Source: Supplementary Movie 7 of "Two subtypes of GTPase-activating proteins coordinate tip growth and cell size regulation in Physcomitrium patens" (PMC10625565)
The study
ROPs are plant small GTPases that help set cell polarity. Two kinds of GTPase-activating protein, RopGAPs (six genes in this moss) and RenGAP (one gene, PpREN), can switch them off. The authors remove or overexpress these proteins and examine growth, branching and division in protonemata, the moss's filamentous tissue.

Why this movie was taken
Side branches form from subapical cells, the cells behind the tip cell of a filament, which make a bulge and then divide. Bulge size was already known to be able to affect where the division plane is placed, so the authors filmed division in the mutant. This is one subapical cell of the ropgap, ren septuple mutant, which carries mutations in all six RopGAPs and lacks PpREN. Magenta is Lifeact-mCherry, an actin reporter; the description does not say what the green signal is. Single panel, one frame every 2 min, with a printed clock from 0 to 194 min. Scale bar 10 µm.

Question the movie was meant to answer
How do the nucleus, the phragmoplast (the structure that builds the new cell wall) and the division plane behave in a branching cell without these proteins?

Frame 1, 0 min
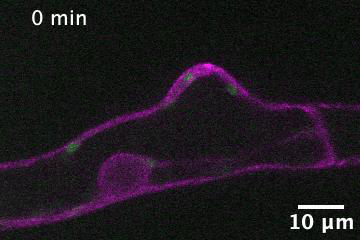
This subapical protonemal cell is preparing to branch: it has already raised a bulge on its side wall, near a cross-wall probably shared with the neighbour toward the filament tip. In wild-type moss, active ROP at the membrane marks the outgrowth site and directs the cytoskeleton and secretion there. The nucleus then moves toward the bulge and divides, and the phragmoplast builds a plate that usually cuts off the branch initial near the bulge's base. RopGAPs and REN speed GTP hydrolysis by ROP, switching it off and probably keeping its active domain confined. With REN absent and all six RopGAPs mutated, the movie asks whether nucleus and division plane still find their proper places.

The cell looks to be in interphase, its nucleus round and intact, with Lifeact outlining it and no spindle or phragmoplast evident. The nucleus has not entered the bulge: it lies against the opposite wall, toward the other end of the cell and nearly 30 µm from the bulge's apex. Lifeact is strongest in the cortex of the bulge, especially its apex, so actin is already polarised there. The dark interior is probably vacuole, crossed by a thin cytoplasmic strand from the nucleus. The few spots of the second, unidentified signal may be chloroplasts.

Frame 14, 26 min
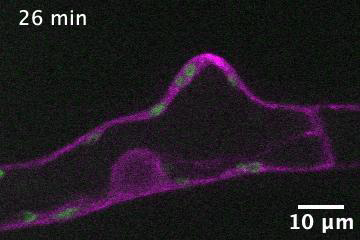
The branch initial is still growing while the nucleus starts a slow approach from far away. The bulge apex has advanced about 2 µm, and Lifeact stays concentrated beneath it throughout, so polarised actin, probably with secretion of wall material, is still being sustained at one site without these GAPs. Over the same period the nucleus crept roughly 2.5 µm along the opposite wall toward the bulge, the cross-wall staying put, so this is movement within the cell. It still hugs that wall as a broad dome, is not lifting into the bulge, and shows no sign of mitosis.

In other moss work, KCH kinesins help position nuclei (PMC8298521), and both actin and microtubules guide the nucleus during branching (PMC7961494); microtubules are not labelled here. A short Lifeact-positive strand lay between nucleus and bulge at 2–8 min, and the nuclear shoulder on that side was drawn to a point at 10 and 16 min, suggesting brief pulls. The dome was smooth again by 20 min, so no lasting actin tether is evident.

The second signal marks discrete bodies, some ring-like, that shift within the cortical cytoplasm, consistent with chloroplasts.

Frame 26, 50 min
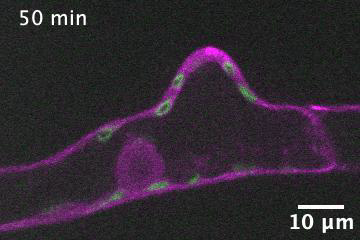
The nucleus begins to come away from the opposite wall, but it is not yet travelling into the bulge. It stays a broad dome until 46 min, then by 50 min is a taller oval whose upper edge sits about 2 µm farther from the wall, with chloroplast-like bodies beside its narrowed base. A small focus shift could exaggerate this. Its earlier creep along the cell has nearly stalled.

The nuclear outline is briefly drawn into points at 30–32 and 42 min, with one arm at 32 min directed toward the near flank of the bulge. This suggests intermittent pulling through cytoplasmic strands, perhaps by unlabelled microtubules. The faint strand reaching toward the cross-wall fades by 46 min.

The bulge meanwhile advances about 1.5 µm, its Lifeact-rich apical cortex maintained, so outgrowth outpaces nuclear approach: nucleus and apex remain roughly 30 µm apart. The chloroplast-like bodies travel through the bulge's cortical cytoplasm, so transport there is active. The nucleus remains intact, with no spindle-like or phragmoplast-like structure visible, so the cell has probably not entered mitosis.

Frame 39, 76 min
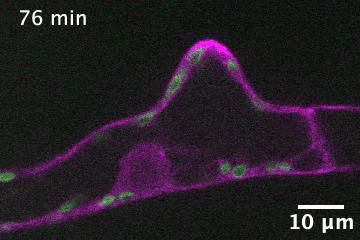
The nucleus has not committed to moving into the branch. The lift from the opposite wall that I reported at 50 min did not last: its upper edge is drawn to a blunt point at 54 min, but by 64 min it has settled back into a broad dome on that wall, so the rise was probably a transient pull, a rotation or a focus shift. Net progress toward the bulge is only about 1 µm.

From 64 min, faint Lifeact-positive cytoplasm extends from the nucleus toward the cross-wall, and by 76 min a thin strand leaves its upper shoulder. This could help position the nucleus, but it does not lead into the bulge.

The bulge advances another 1.5 µm or so, with Lifeact still strongest at its apex, and chloroplast-like bodies move up close to the tip. Outgrowth and organelle transport therefore continue while the nucleus lags, roughly 31 µm from the apex. The nucleus remains a coherent body, with no spindle- or phragmoplast-like structure visible.

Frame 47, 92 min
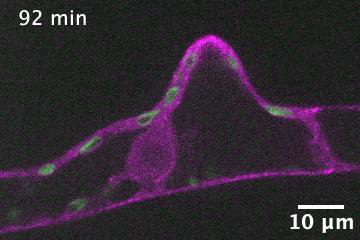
The nucleus finally commits to leaving the opposite wall and is drawn toward the bulge. Until 82 min it is still a broad dome; its upper end then narrows toward the base of the bulge, and by 90 min its rear lifts off, leaving dark, vacuole-like gaps crossed by cytoplasmic strands. By 92 min it is a teardrop, its tapered end joined to cortical cytoplasm at the near flank of the bulge and its rear on a narrow stalk. This change in attachment makes a focus shift alone an unlikely explanation.

The taper suggests a pulling force from the bulge side, probably through microtubules and motors, though Lifeact in the new bridge leaves a role for actin possible. The faint strand toward the cross-wall fades meanwhile.

The nucleus has moved about 3 µm while the apex, still Lifeact-rich, advanced about 1 µm, so their separation falls to roughly 29 µm. The nucleus remains outside the bulge, with no spindle or phragmoplast visible.

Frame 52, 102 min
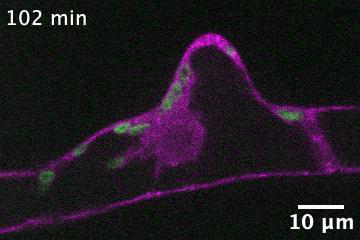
The nucleus breaks free of the opposite wall and travels to the base of the bulge, covering about 6.5 µm in 10 min, much faster than its earlier creep. The broad rear stalk is lost first: by 96 min the nucleus has rounded up, at 98 min only a thin Lifeact-positive thread still reaches the wall, and by 102 min a short stub remains in this plane. Rounding as the rear attachment thins suggests that the earlier teardrop was stretched between a forward pull and a trailing anchor. Motion is fairly steady, so losing this tether probably eased the journey rather than triggering it.

Cytoplasm thickens between the nucleus and the bulge's near flank, and chloroplast-like bodies gather there, one on a trailing strand. The cell is probably moving cytoplasm and organelles with its nucleus, perhaps ahead of division. The apex barely advances, so the nucleus now gains on it, at about 24 µm. It remains below the bulge, its edge slightly ragged but without visible spindle or phragmoplast.

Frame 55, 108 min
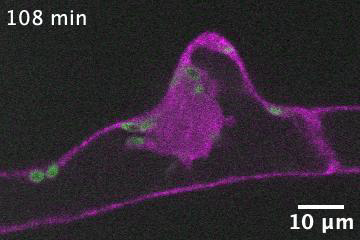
The cell has probably entered mitosis at the base of its bulge. At 102 min the nucleus was still a disc slightly dimmer than the cytoplasm around it; by 104 min that boundary is gone, and Lifeact signal is nearly even across a broad, irregular mass. Nuclear envelope breakdown, mixing nucleoplasm with cytoplasm, would explain this. The nucleus could instead have slipped out of the focal plane behind thick cytoplasm, and without a chromatin or microtubule marker I cannot separate the two. No spindle or phragmoplast is distinguishable.

Cytoplasm keeps gathering here. The mass sends blunt lobes toward the opposite wall at 106 min, then draws them in by 108 min, leaving short projections. It now fills much of the bulge's near side and base, with chloroplast-like bodies at its edges, but vacuole-like space remains on the far side. The apex scarcely advances, though its Lifeact-rich cortex persists. If this is mitosis, division begins off-centre at the base, not deep in the outgrowth.

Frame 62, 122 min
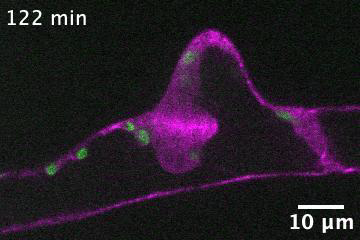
The cell has divided its nucleus and is building a phragmoplast at the base of the bulge. This strongly supports my reading of envelope breakdown at about 104 min and makes loss of focus unlikely as the explanation. The mass becomes a smooth oval by 110–112 min, and from 116 min it broadens at mid-height while narrowing above. Lifeact brightens there at 118 min, forms patches at 120 min and fuses into a continuous band about 14 µm long by 122 min, probably phragmoplast actin gathering where vesicles build the plate.

The band lies across the bulge's axis, so the unseen spindle probably pointed along that axis, sending one chromosome set toward the branch and one into the parent cell; daughter nuclei are not resolved. Its near end adjoins the near flank, but its other end stops in vacuole-like space roughly 12 µm short of the far base. The phragmoplast must therefore expand asymmetrically to seal off the branch.

A thin strand to the opposite wall at 118–120 min has left the plane by 122 min.

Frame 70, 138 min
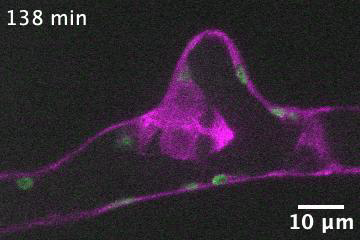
The phragmoplast is now expanding unevenly, adding plate toward the far side of the bulge. Lifeact dims in its middle from about 128 min and thins there by 138 min, while the free end brightens, as expected when the cytoskeleton disassembles where the plate has formed and gathers at the growing edge. Daughter nuclei have probably re-formed on either side: a rounded disc appears in the parent cell by about 128–130 min and another at the bulge's base by 132–134 min, supporting the division I inferred.

The near end has met the flank and its Lifeact fades, whereas the free end stays intense and advances about 4 µm. It tilts slightly toward the opposite wall, so its tip remains 9–10 µm from both that wall and the bulge's far base; its attachment site is undecided. The thin strand from the parent-cell side to the opposite wall is back at 124–130 min, and a chloroplast-like body beside it later lies at that wall. Vacuole-like gaps open beside the nuclei.

The apex now creeps at only about 1 µm per hour, against nearly 4 µm per hour before 90 min. It had already slowed by about 105 min, when its Lifeact-rich cap was still thick; the cap itself thins between about 126 and 138 min. Slowing therefore came around mitotic entry, before the cap declined.

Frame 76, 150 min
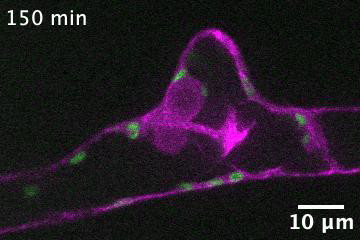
The phragmoplast keeps expanding into vacuole-like space and has not yet sealed the cell. Its free edge gains about 3 µm at a roughly even pace near 0.25 µm per minute, the same as before, while its compact Lifeact wedge becomes a star with points reaching into the bulge, toward the far base and toward the opposite wall. A faint thread from the lower point toward that wall is visible at 144 min and again at 150 min, and at 146 min another links an upper point to the bulge's far flank. In moss, actin filaments span the gap between phragmoplast edge and cortex, and with myosin VIII they help guide it there (PMC4171706), so these projections may be probing or pulling toward an attachment site, but neither wall has been reached by the main edge.

Behind it, a Lifeact-positive band links the edge to the near flank, probably cytoplasm along the young plate. The daughter nuclei are now distinct, smooth discs on either side, confirming my reading of nuclear re-formation. Both stay close to the plate, with the parent-cell nucleus shifting about 2 µm toward the near flank. The bulge apex hardly moves; its Lifeact cap brightens only at 150 min, too briefly to call faster growth resumed.

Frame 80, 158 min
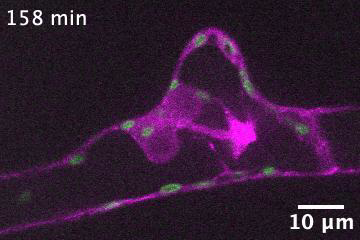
The phragmoplast continues its advance at an unchanged pace and begins to be linked to the bulge's far side, although cytokinesis remains incomplete. Its free edge gains about 1.5–2 µm, spread evenly over the interval, while filling out from a thin-armed star into a broader block. At 152–154 min a thin cytoplasmic bridge joins the branch nucleus, the star's upper arm and the far flank, and a finer thread rises from the outer arm toward the far base; by 156 min that arm reaches almost to the far base. These links are gone or out of plane at 158 min. The edge, which had been drifting toward the opposite wall, turns slightly back toward the bulge over the same minutes, as if the far-side links were pulling or guiding it, though timing alone cannot show this.

The lower point stays about 3–4 µm from the opposite wall, with faint threads bridging that gap, so both cortical sites are still contacted.

The parent-cell nucleus backs about 2 µm away from the plate, while the branch nucleus stays near it and becomes less sharply outlined, perhaps from a focus shift. Chloroplast-like bodies move up to the bulge apex, so cytoplasmic transport continues in the unsealed branch. The apex hardly moves, and the strong apical Lifeact of 150 min has faded.

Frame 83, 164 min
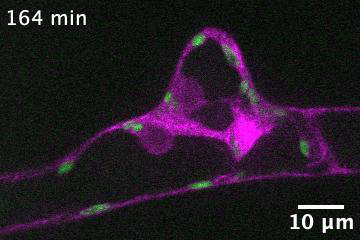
The phragmoplast is now favouring the bulge's far base, where its link with the cortex thickens. A Lifeact-positive arm points to that flank at 160 min, and by 162–164 min diffuse cytoplasm joins the mass to it, much broader than the thin threads of 152–156 min. The intense core itself moves only about 1 µm and stays several micrometres short, so this is probably a guiding bridge rather than finished plate.

The opposite wall has not clearly lost out. The lower point still stops about 3–4 µm away, and a thread that spans the gap at 162 min is gone by 164 min. A chloroplast-like body settles beside this point, and the band along the young plate thickens, so cytoplasm is still collecting around the division site.

The parent-cell nucleus shifts back and forth, ending about 2 µm closer to the plate, so its earlier retreat was not sustained. The branch apex remains nearly stationary, though Lifeact strengthens along the far flank by 164 min.

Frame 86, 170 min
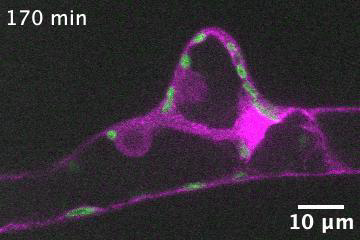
The phragmoplast now appears to be docking at the bulge's far base. The diffuse bridge of 164 min fills in with strong Lifeact, which meets the cortex by 168 min and broadens that contact by 170 min, while the main mass shifts about 2 µm that way. In moss, actin and myosin VIII help guide phragmoplasts to the cortex, so the earlier arm was probably the guide and the bulk has followed. This favours a wall across the bulge's base. The intense signal hides the plate edge, however, and nothing here marks wall fusion, so sealing is unproven. The lower point persists with its chloroplast-like body, still about 3 µm from the opposite wall.

The parent-cell nucleus retreats about 5 µm along the near-side wall, and the branch nucleus rises about 1–2 µm into the outgrowth. The daughters are probably being released from the division site as the phragmoplast finishes, and vacuole-like space opens between the branch nucleus and the mass. Chloroplast-like bodies line the far flank, but the apex remains stationary.

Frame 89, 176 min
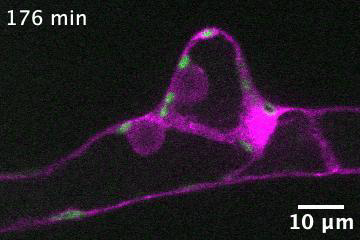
The phragmoplast is holding its new attachment at the bulge's far base, which strengthens the case that the wall will cross there. Its Lifeact-rich mass keeps broad contact with that cortex in every frame and shifts about 1.5–2 µm farther toward it, a chloroplast-like body lodged at the junction. Persistent Lifeact suggests that actin there has not yet disassembled, so cytokinesis may still be finishing, and wall fusion remains unproven.

The lower point has not been abandoned. A diffuse link to the opposite wall at 174 min becomes a clear, thin cytoplasmic strand by 176 min. Because the bulk stays at the bulge base, this is more likely a residual or supporting tether than a rival plate.

The parent-cell nucleus returns about 2.5 µm toward the plate, so the retreat I took as release was at least partly temporary. The branch nucleus holds its place beside the near flank. Several chloroplast-like bodies leave the far flank in this plane, while the apex remains stationary.

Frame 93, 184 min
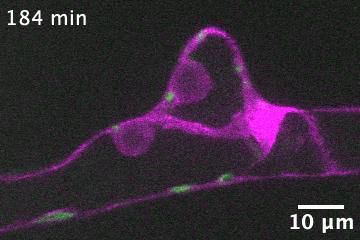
The phragmoplast is consolidating at the bulge's far base rather than choosing a new site. Its Lifeact-rich mass stays attached in every frame, shifts roughly another 1.5 µm that way and spreads along the cortex toward the cross-wall, becoming a broad-based wedge. Actin and cytoplasm therefore still gather where the plate should join the parental wall. With no sign of this accumulation dispersing and no plate or membrane marker, I cannot say the branch is sealed.

The lower point still faces the opposite wall, but its thin strand comes and goes, clear at 180 min and only faint by 184 min. This fits a tether, not advancing plate.

The parent-cell nucleus holds still until 180 min, then retreats about 2.5 µm, again suggesting loosening from the division site. The branch nucleus stays beside the near flank, looking slightly larger, from post-mitotic swelling or a focus shift. Chloroplast-like bodies leave the mass in this plane, while the apex remains stationary.

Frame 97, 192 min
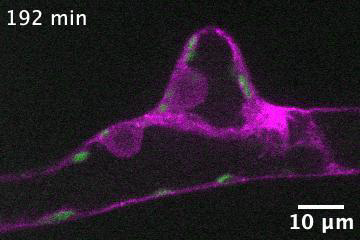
The phragmoplast appears to be disassembling at its docking site, the first sign that cytokinesis is nearing completion. Its saturated Lifeact core shrinks toward the bulge's far base, while the lower point dims to a faint stub by 190 min and breaks into diffuse cytoplasm by 192 min. Actin is probably released once the edge has reached the parental wall, although a focus change could contribute. The lost point supports my reading of a tether rather than a rival plate. A continuous Lifeact-positive band, bowed toward the parent cell, now links both sides of the bulge's base, as expected if a young wall spans it, but membrane fusion remains unmarked.

Released cytoplasm may be feeding the new fine strands that cross the vacuole-like space toward the cross-wall. The parent-cell nucleus retreats another 2–2.5 µm after 188 min, whereas the branch nucleus settles about 2 µm toward the plate. Chloroplast-like bodies reappear along both flanks, but the apex has not advanced and its Lifeact cap thins, so tip growth has not resumed.

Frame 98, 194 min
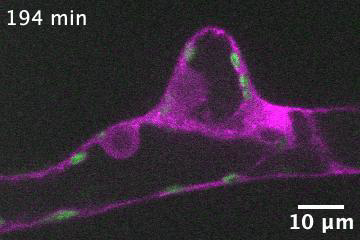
The phragmoplast is still disassembling as the movie ends, but has not finished. Its brightest Lifeact core at the bulge's far base has shrunk further since 192 min and is now about half its size at 184 min, while the dimmer cytoplasm around it and the young-plate band change much less. This supports local actin release rather than general fading, as expected once the edge has met the parental wall, though a focus change could contribute. A short lower stub reappears beside a chloroplast-like body, with a faint strand slanting toward the opposite wall, so loose cytoplasmic strands are still being remodelled there.

The bowed Lifeact-positive band still spans the bulge's base, so the branch is probably walled off there, though sealing remains unproven. The daughter nuclei keep their places on either side, and the apex has not regained its earlier speed.

Overall, this mutant cell divided with its nucleus at the near side of the bulge's base, so its phragmoplast had to extend far across a wide opening, docking about 46 min after its band formed. Probably both the off-centre nucleus and the broad bulge contributed, but without wild type here I cannot assign this to GAP loss.

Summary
In moss side branching, polarised growth raises a bulge, the nucleus moves toward it and divides, and a phragmoplast builds a wall across its base. ROP normally helps set this polarity; this cell lacks the GAPs that restrain it, yet actin stayed concentrated at one bulge apex as it grew about 8 µm, some 6 µm of it before 92 min. The nucleus lagged on the opposite wall until about 82 min, then detached and covered about 6.5 µm between 92 and 102 min. It probably entered mitosis at about 104 min, beside the bulge's near flank rather than deep in the outgrowth. A phragmoplast band formed by 122 min, and daughter nuclei reappeared at about 128–134 min. The near end met its flank early; the other crossed vacuole-like space at a steady 0.25 µm per minute or so, sent projections toward the bulge's far base and the opposite wall, and appeared to dock at the far base by 168 min. The bright Lifeact there then shrank by about half between 184 and 194 min, as expected of a phragmoplast disassembling, but completion remains unproven.

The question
Partly answered. Without these proteins, the nucleus still migrates and divides, but it sets out only after the bulge has gained nearly 6 µm, and it stops off-centre at the bulge base (92–104 min). The phragmoplast therefore expands one-sidedly across a wide opening. Its free end first tilts toward the opposite wall (122–152 min), then turns and docks, apparently, at the far base (154–170 min). In wild-type moss, myosin VIII marks the neck of the emerging branch before mitosis (PMC4171706), so this end point may be the usual site reached by an unusual route. The inferred division plane cuts off the branch along a bowed line, leaving one daughter nucleus on each side (170 and 194 min). Microtubules, chromatin and plate are unlabelled, so spindle orientation, mitotic timing and wall sealing are inferred. With one mutant cell and no wild type, I cannot say which features result from GAP loss.

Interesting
First, the free phragmoplast edge repeatedly extended Lifeact-positive points and threads toward two walls (144–184 min). Links to the far side appeared in three successive frames (152–156 min), just as the edge turned that way. These may be actin tethers that guide it, or passive cytoplasmic strands. I am confident they occur, but unsure of their function. Test by imaging myosin VIII and microtubules, cutting strands with a laser, or depolymerising actin after band formation.

Second, the nucleus travelled fast only just before its apparent envelope breakdown (92–104 min). A cell-cycle signal may trigger transport; the timing is moderately certain, the link speculative. Test with microtubule and cell-cycle reporters, arresting cells in G2, and kinesin mutants.

Third, the apex slowed from nearly 4 to about 1 µm per hour around mitotic entry (90–105 min), before its Lifeact cap thinned (126–138 min), and had not sped up by 194 min. The cell may divert secretion and actin to division, although photodamage is possible. The slowing is fairly certain, its cause is not. Test by tracking secretory vesicles and active ROP over longer periods at low light, in wild type and mutant.

